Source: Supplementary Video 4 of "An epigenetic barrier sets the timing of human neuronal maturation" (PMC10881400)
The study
The authors make cortical neurons from human pluripotent stem cells in culture, with the neurons born at roughly the same time, and test whether chromatin regulators acting in the progenitor cells influence how the neurons later mature.

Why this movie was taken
It is one of a set comparing neurons from progenitors given different inhibitors; Video 3 is the DMSO control. Here WA09 (H9) progenitors were treated with the EZH2 inhibitor GSK343 (4 µM) from day 12 to 20, then it was washed out. Neurons received lentivirus encoding the calcium sensor GCaMP6m (brighter when calcium rises) at day 25 and were filmed at day 40, without added stimulation, by epifluorescence (10× or 20× objective). One panel, one field of view. Intensity is shown in false colour, apparently from dark blue (low) through cyan and yellow to red and white (high). 800 frames, about 200 ms apart as stated; the printed clock, apparently min:s, runs from 00:00 to 03:11. No scale bar.

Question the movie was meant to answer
What spontaneous calcium activity do these neurons show, in which cells, how large and how often, and how is its timing related between cells?

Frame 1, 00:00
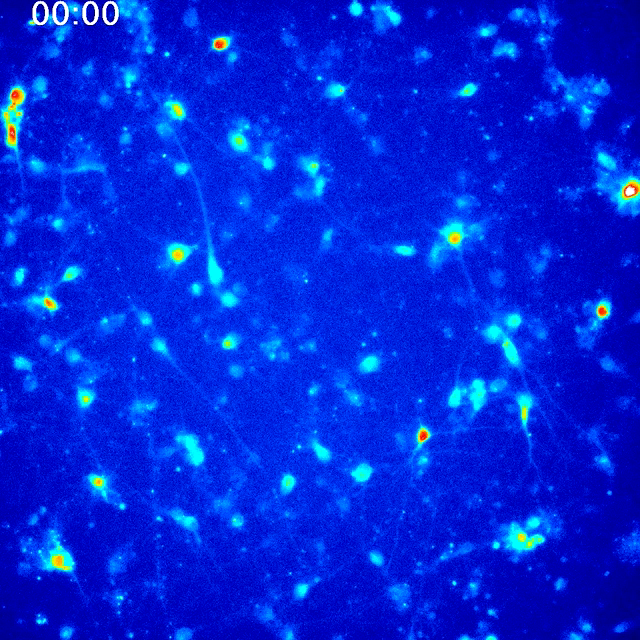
These are human cortical neurons at day 40, a near-synchronous cohort whose progenitors spent eight days with EZH2 inhibited. EZH2 deposits the repressive H3K27me3 mark, so the experiment asks whether loosening that repression before neurons are born changes how soon they become excitable and connected. GCaMP6m reports this indirectly: in neurons generally, spikes open voltage-gated calcium channels, calcium floods the soma within a fraction of a second, and pumps, exchangers and buffers clear it over about a second or more. Cells firing independently would suggest intrinsic excitability; cells rising together would suggest synaptic or other coupling, since nothing is stimulating them.

At this moment most somata sit at low to moderate GCaMP signal, scattered singly or in small clumps. Several have clear polarity, including one teardrop-shaped cell with a long, tapering process, and fine neurites cross between cell groups, so contact is possible, though synapses cannot be seen. A minority of somata are much brighter. One frame cannot say whether these are mid-transient, carry more lentiviral sensor, or are unhealthy cells with sustained high calcium; the beaded, intensely bright pair at the culture's edge of view is probably a candidate for the last. Only change over time will separate these, and this frame gives a provisional baseline.

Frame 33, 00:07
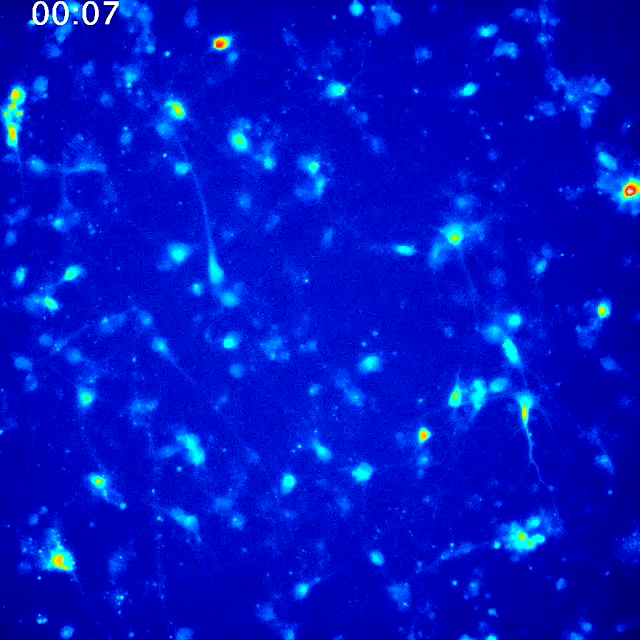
The neurons fire together: between about 00:01 and 00:03, GCaMP6m rises in many somata scattered across the field, then falls over the next three to four seconds. Shared timing in separated cells, without stimulation, favours a network burst, probably driven by recurrent excitatory synapses, though gap junctions remain possible. The multipolar neuron is among the strongest responders, its soma and processes brightening together as expected if spikes open calcium channels throughout the cell. The cluster below it joins, as do the teardrop cell and its neighbour. The slow decline suggests trains of spikes plus sensor lag.

Recovery varies: a soma near the lower centre stays high past 00:04, and one tapered neuron's process is still bright at 00:07, perhaps from longer firing or slower clearance. Some bright cells barely change, while others show no clear response.

Before the burst many somata, including the multipolar one, were still falling from their opening level, so that frame was a poor baseline, probably an earlier event's tail with some initial bleaching. The beaded edge pair also rose and fell, weakening my sustained-calcium reading.

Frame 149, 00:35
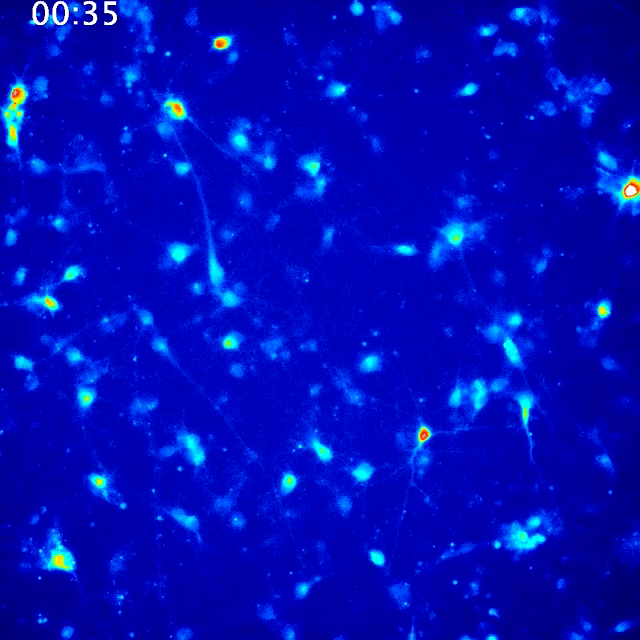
The network bursts three times here, then some neurons fire outside it. At 00:10, 00:21 and 00:28 GCaMP6m jumps within about a second in the multipolar neuron, the cluster below it, the teardrop cell's neighbour and other distant somata, leaving gaps of about eight, eleven and seven seconds since the first burst. Many of the same cells take part each time, which supports a recurrent circuit. They do not respond identically: at 00:21 the neighbour and the upper cluster soma rise only weakly, and the teardrop's process and the far-end soma start about half a second before the multipolar cell.

Fine dendrites lose half their signal in about a second while the multipolar soma takes nearer two, probably because thin processes, with more membrane per volume, clear calcium faster, although the clipped scale lengthens the soma's plateau. After the third burst most somata recover by 00:32 to 00:33, but the soma at the far end of the teardrop cell's process peaks later and stays raised.

At 00:34 to 00:35 a compact neuron left of the bipolar cell brightens again with its long neurites, and both edge groups rise too, while the multipolar cell and its cluster stay quiet. Intrinsic firing or a small subcircuit could explain this. The edge pair was already high before the 00:28 burst, and its repeated fluctuations further weaken the sustained-calcium idea.

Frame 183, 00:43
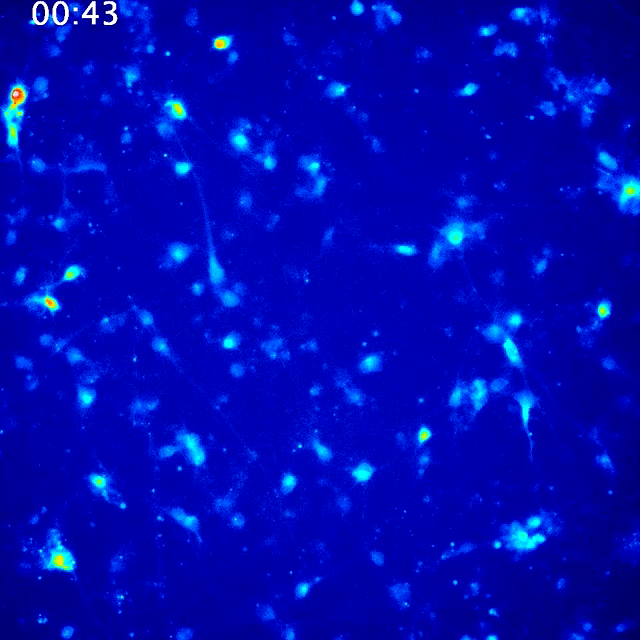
The network bursts a fifth time, about seven to eight seconds after the fourth; with earlier gaps of about seven to eleven seconds, its rhythm is only loosely regular. By 00:37 GCaMP6m is high in the multipolar neuron, the cluster below it, the teardrop cell, its neighbour and the soma at the far end of its process, along with fine dendrites. The same cells keep joining, which strengthens the case for a stable recurrent circuit.

The compact neuron and both edge groups rose before this burst, so what I called firing outside the network may have been its run-up. They could be early recruits or could have helped trigger it; one coincidence cannot tell. The right-edge cell was already falling as the others peaked.

The multipolar soma has lost most of its signal by about 00:40, but the far-end soma and compact neuron stay high until about 00:41, probably from longer firing or slower calcium clearance. At 00:42 to 00:43 the upper cell of the left-edge pair rises again while its partner and the network stay quiet, suggesting intrinsic or very local drive.

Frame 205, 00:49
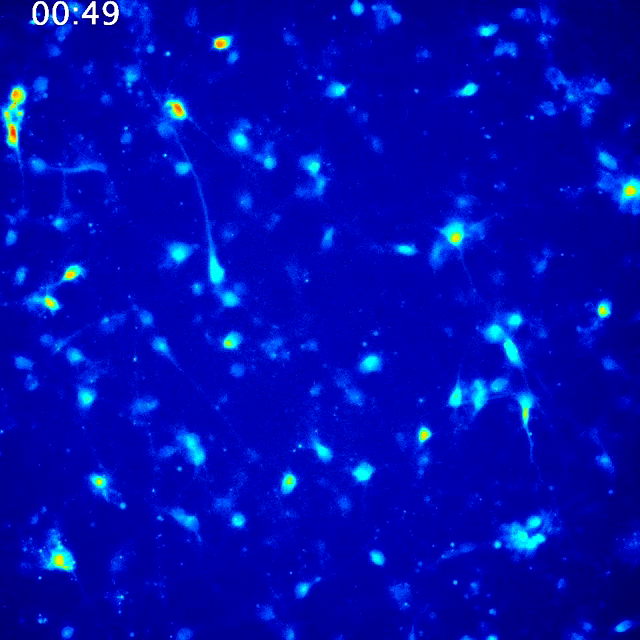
The network bursts a sixth time, about nine seconds after the fifth, so the gap still varies within roughly seven to eleven seconds. By 00:45 GCaMP6m has risen in the teardrop cell, its neighbour, the multipolar neuron and their fine processes. Most peak near 00:46, the brightest saturating the scale. Repeated recruitment again favours recurrent excitation.

The far-end soma lags the multipolar soma by nearly half a second, although the teardrop cell's process, which runs on past it, is already bright. They therefore look like separate neurons, the soma recruited later, perhaps by slower synaptic build-up. It also stays high at 00:49, when the neighbour and fine dendrites have largely recovered. A few other somata peak only at 00:47 to 00:48.

The upper left-edge cell dimmed slightly before the burst, then rose with its partner at 00:45 to 00:46. The right-edge group rose with the network rather than ahead of it, weakening the idea that it is a consistent early recruit.

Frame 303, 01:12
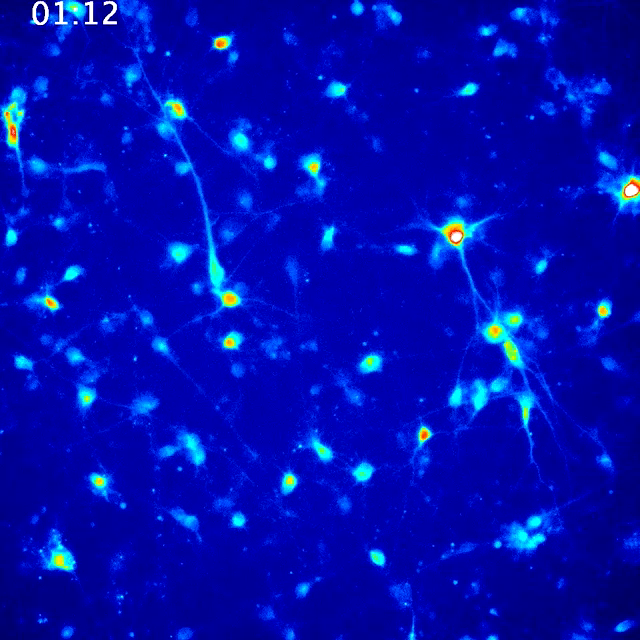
The network bursts three more times here: at about 00:53, 01:04 and 01:12. The gaps, about seven, eleven and eight seconds, keep within the spread seen before and show no fixed period. The multipolar neuron and the cluster below it decline over about four seconds after each, lie quiet, then jump within a second, their dendrites filling too. Excitation probably spreads rapidly once the circuit recovers from synaptic depression or an after-hyperpolarization.

The soma below the teardrop cell's neighbour fires at about 00:50, 01:00 and 01:10, ahead of each burst, but its lead varies from about one to four seconds, so it may be an early recruit or simply fire on its own schedule. The far-end soma saturates at 00:53 and 01:04 but rises only moderately with the 01:12 burst, so its input or excitability differs from burst to burst.

The right-edge cell rises again around 01:08 to 01:09 while the network is quiet. The upper left-edge cell fires alone at 00:51, joins at 01:04 and shows no clear rise by 01:12. Both therefore seem only partly coupled.

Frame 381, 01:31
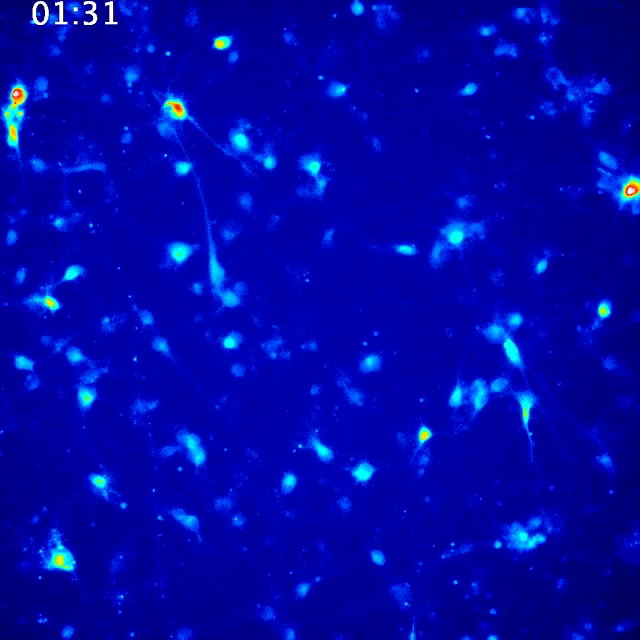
The network bursts again at 01:21, about nine to ten seconds after the last, then is quiet from 01:24 to 01:31 while a few neurons fire without it. In the burst GCaMP6m rises in the upper cluster soma and the teardrop's process slightly before the multipolar soma, whose peak is a little below most earlier ones; by 01:23 that soma is falling. It and its cluster then settle to a low level and stay there.

Around 01:27 to 01:29 calcium rises in the far-end soma, filling a second neurite that runs away from the teardrop cell, whose own process stays dim. This confirms that they are separate neurons, and shows that the far-end cell can fire outside bursts as well as in them. The compact neuron and the soma below the teardrop's neighbour brighten modestly at about 01:28, so a small subcircuit is possible, as is coincidence. No burst follows within three seconds, weakening my early-recruit reading: their firing is evidently not sufficient to ignite the network at once, perhaps because it is still refractory.

The upper left-edge cell peaks near 01:25 to 01:26, dims, then rises again by 01:31, and the right-edge cell fluctuates separately, probably from intrinsic or local drive.

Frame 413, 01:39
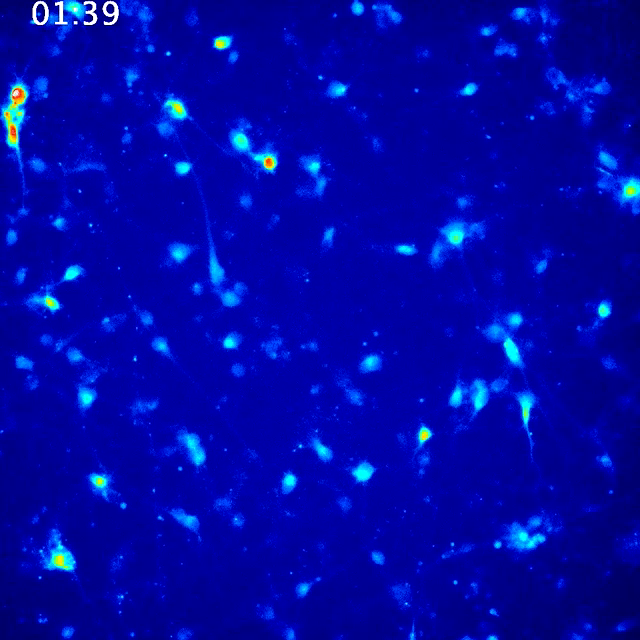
The network bursts again at 01:32, then recovers and stays quiet to 01:39. GCaMP6m saturates in the multipolar soma and fills its dendrites, while a soma in the cluster below, the teardrop cell and its neighbour rise with it. The renewed recruitment of the same cells supports one recurrent circuit, probably released from refractoriness well within the eleven seconds since the last burst. Fine neurites are largely dim by 01:34, whereas the multipolar soma declines over about five seconds, consistent with slower somatic calcium clearance.

The far-end soma and right-edge cell were already high at 01:31. I called the far-end soma's firing outside the burst, but it may have been part of the run-up; whether it helped ignite the burst cannot be told. The lower-centre soma again recovers late, near 01:35.

A small soma near the outer part of the far-end cell's second neurite, silent until now, rises with the 01:32 burst, peaks about two seconds later, and fires strongly again at 01:39 as the left-edge pair rises too, while the far-end soma stays comparatively low. That argues against the far-end cell driving the small soma at 01:39, and favours intrinsic or other local input.

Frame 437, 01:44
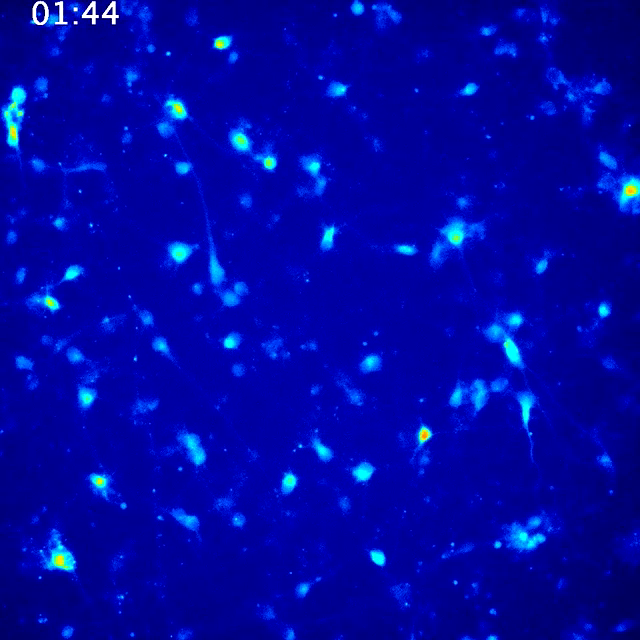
The network bursts again at 01:40, about eight seconds after the last, toward the short end of the gaps so far. GCaMP6m saturates in the multipolar soma and fills its dendrites, while the cluster below, the teardrop cell and its neighbour join. Fine dendrites are mostly dim by 01:41, but the multipolar soma takes about three seconds to settle.

The far-end soma rises with the others this time, its neurites filling too, so late recruitment is not a fixed property; its input or excitability probably varies from burst to burst. The right-edge cell does the reverse of 01:31: it is only moderate as the multipolar cell peaks, saturates about a second to a second and a half later, and is still raised at 01:44. It can therefore follow the network, probably through delayed or indirect drive.

The small soma and left-edge pair that I treated as firing separately at 01:39 may have been part of this burst's run-up, though causation is unproven. By 01:44 a few scattered somata, including one near the lower edge, brighten while the main network is quiet.

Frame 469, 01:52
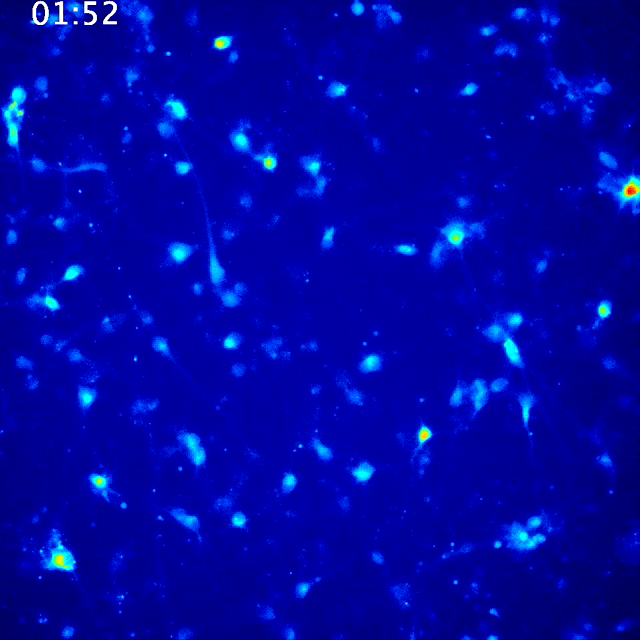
The network bursts again by 01:47, about seven seconds after the last. With bursts at 01:32 and 01:40, this gives a loosely regular run, probably set by recovery from synaptic depression or after-hyperpolarization. GCaMP6m saturates in the multipolar soma and fills its dendrites, while two somata in the cluster below, the teardrop cell and its neighbour rise too. Fine dendrites fade substantially by 01:48, but the multipolar soma takes until about 01:51 to recover.

One mid-left soma brightens at 01:45 and has dimmed by the burst, and the lower-edge soma declines without a clear burst response. Their early firing may therefore be independent rather than run-up. Other cells join but recover on their own schedule: the upper left-edge cell stays high to 01:49, and the small soma near the far-end cell's second neurite peaks around 01:48. The right-edge cell saturates with the network, falls by 01:51, then rises alone at 01:52, consistent with both network input and intrinsic or local drive.

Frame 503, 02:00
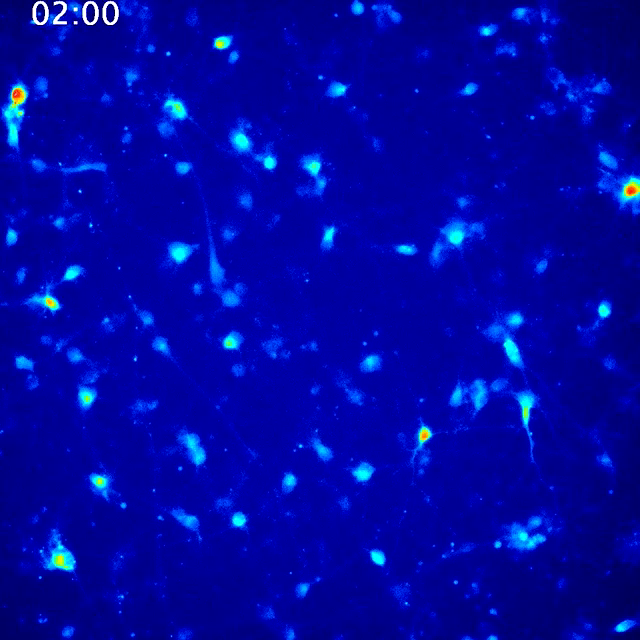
The main network stays quiet for the whole interval, about 13 seconds after the burst seen at 01:47, longer than any earlier gap. The multipolar neuron, teardrop cell and neighbour show no burst-like rise; with multipolar transients lasting seconds, a full burst could not have slipped past. Recovery from refractoriness therefore probably sets a minimum interval, with ignition also needing enough chance activity.

Individual neurons keep firing. The lower left-edge cell peaks around 01:54 to 01:55 and fades before its partner saturates at 02:00, so the pair is not tightly coupled. The right-edge cell dims by 01:56 and saturates by 01:58 without igniting the network.

From 01:59 to 02:00 more cells join: the bipolar neuron and its process, then the compact neuron with its neurites, a mid-left soma with fine processes, and a few lower somata. This could be a subcircuit or the run-up to a burst; the quiet core cannot yet distinguish them.

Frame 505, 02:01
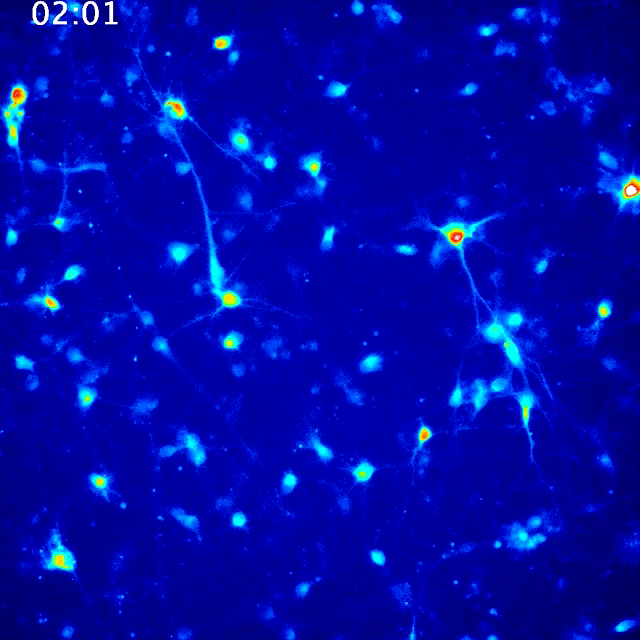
The network bursts again at about 02:01, roughly 14 seconds after the last. Within about a second GCaMP6m goes from near rest to saturation in the multipolar soma and fills its dendrites, including the branching one that reaches into the cluster below, where several somata rise. The teardrop cell, its neighbour and the far-end soma join with their neurites, and a fine branched process at mid-left lights up with its small soma. The same core's recruitment after a longer gap fits a recurrent circuit that can be ready but must wait for ignition.

The bipolar and compact neurons and the mid-left soma were already raised at 02:00 and barely change now. Their activity therefore looks more like run-up than a separate subcircuit, though whether they helped ignite the burst is unproven. The right-edge cell, high beforehand, now saturates, consistent with network input adding to its own firing. Many other somata stay unchanged, so participation remains partial.

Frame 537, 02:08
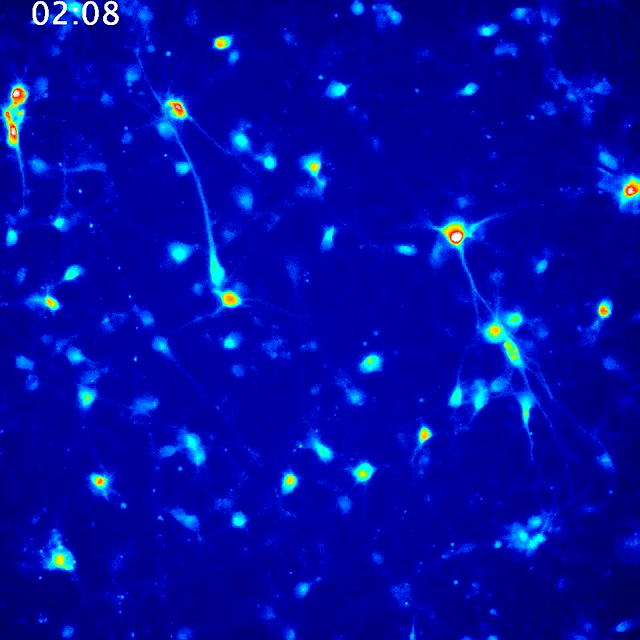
The network completes one burst and fires another about seven seconds later, the shortest gap so far. After peaking near 02:02, GCaMP6m falls in the multipolar neuron, the cluster below it and the teardrop's neighbour by 02:04 and stays low through 02:06, so these are two bursts. Coming after a 14-second wait, this suggests that recovery takes under seven seconds and that chance ignition sets much of the spacing.

Recruitment is fast but staggered: at 02:07 the far-end soma saturates and the teardrop process fills, while the neighbour and upper cluster soma rise strongly only by 02:08. The far-end cell can therefore be early as well as late. The soma below the neighbour brightens at 02:06 and fades as the burst begins, again a possible but unproven early recruit.

The small soma near the outer part of the far-end cell's second neurite peaks late, at 02:03, probably through delayed input. Both left-edge cells reach their peaks in both bursts, so they are more coupled to the network than I thought.

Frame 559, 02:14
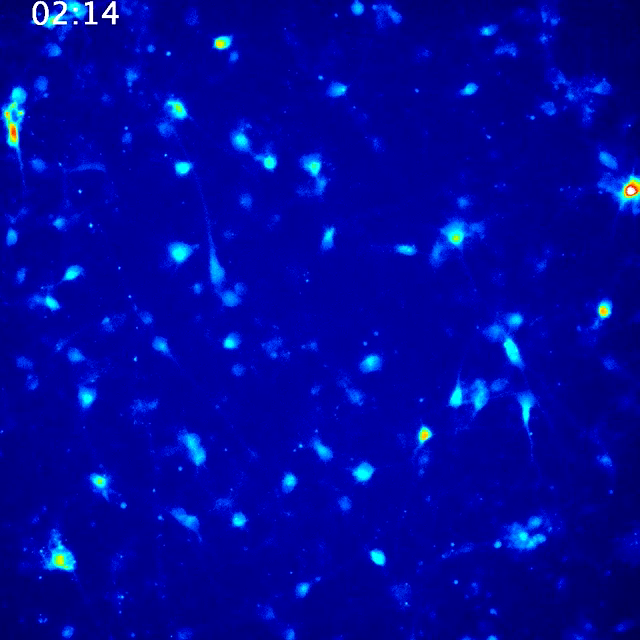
The network recovers from the 02:08 burst and does not fire again by 02:14. GCaMP6m leaves the fine dendrites first, mostly by 02:09 to 02:10, while the multipolar soma falls quickly at first and then more slowly, levelling off around 02:12. The upper cluster soma and the teardrop's neighbour are largely down by 02:10, but the far-end soma is still somewhat raised at 02:14. This staggered recovery probably reflects differences in firing duration and calcium clearance.

Local activity continues meanwhile. The right-edge cell dips, saturates near 02:11, eases, then saturates again at 02:14, without recruiting the multipolar core. The small soma near the outer part of the far-end cell's second neurite brightens around 02:12, about four seconds after the burst; such a lag makes my earlier delayed-input reading less secure and independent firing plausible. A soma near the lower edge rises by 02:10, dips, and rises again by 02:14. The left-edge pair separates again, its upper cell dimming while the lower recovers signal by 02:14, so their coupling is partial.

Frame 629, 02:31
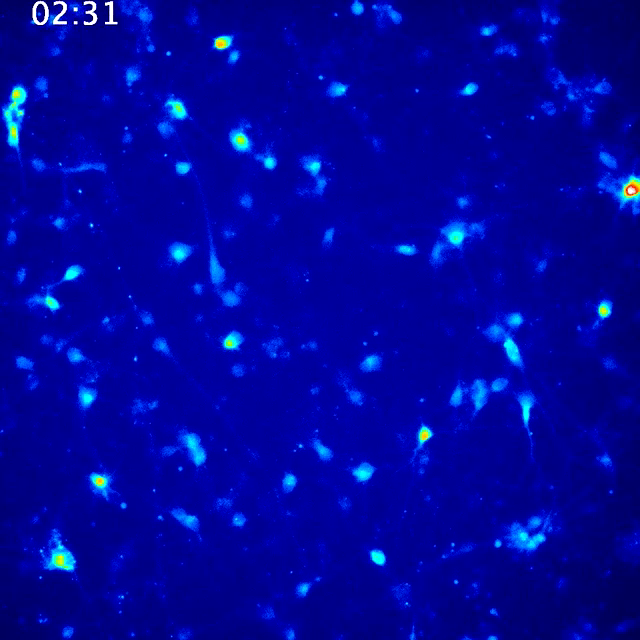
The network fires one full burst and one partial one. At 02:15 to 02:16, seven to eight seconds after the last, GCaMP6m rises in the multipolar neuron and its dendrites, the cluster below it, the teardrop cell and the far-end soma, while the teardrop's neighbour responds only modestly. The core then lies quiet until 02:22.

At 02:23 the far-end soma and its second neurite are raised, as is the upper left-edge cell. By 02:24 GCaMP6m fills the teardrop cell and its process, rises in the upper cluster soma with its neurites, and climbs strongly in a second small soma beside the neurite, closer to the far-end cell than the one that fired at 01:39 and 02:12. The multipolar soma and the teardrop's neighbour brighten only slightly. Excitation therefore can reach distant cells without igniting the whole core, so I overstated the core as a unit that fires together; local synaptic depression or inhibition could limit the spread, but neither is visible.

The teardrop process and cluster soma fade by about 02:27, while the second small soma declines through 02:31. The far-end soma fires again at 02:28, but the teardrop and cluster stay quiet, so its firing alone is not sufficient to recruit them. The right-edge cell again fluctuates on its own schedule.

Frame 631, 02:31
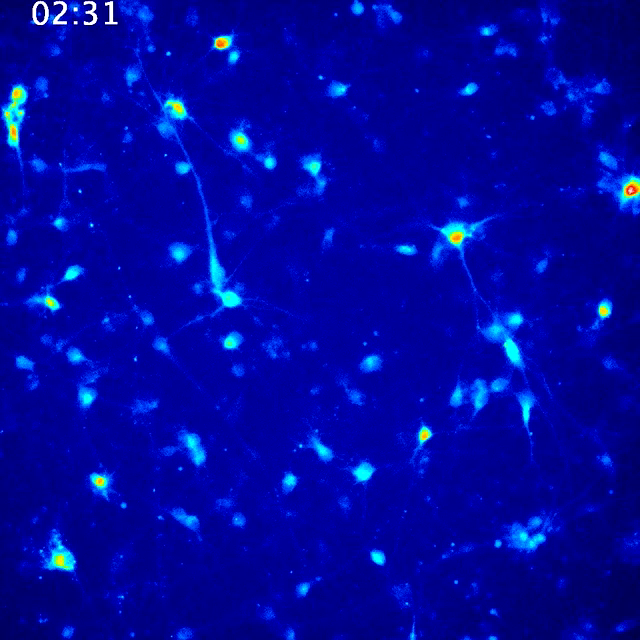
The network bursts again, and this time the core joins, about 16 seconds after its last full burst. Within one clock second GCaMP6m climbs in the multipolar soma and fills its dendrites, including the one reaching into the cluster below, where several somata rise modestly. The teardrop cell and its neighbour brighten together, with the neighbour's branching neurites filling as well. The multipolar cell and neighbour largely sat out the partial burst about seven seconds earlier, so their failure then was temporary, probably reflecting too little input or incomplete recovery.

Such rapid onset in widely separated cells favours spikes and fast synapses over a slowly spreading calcium wave. The somata are not yet saturated while fine processes are already visible, so we are probably seeing the rising phase.

The right-edge cell was already near saturation and changes little, so it could have contributed to ignition but shows no clear recruitment. The far-end soma, which had fallen back, and the left-edge pair, partly recovered from earlier firing, begin to rise with the core. The two small somata beside the far-end cell's second neurite barely respond.

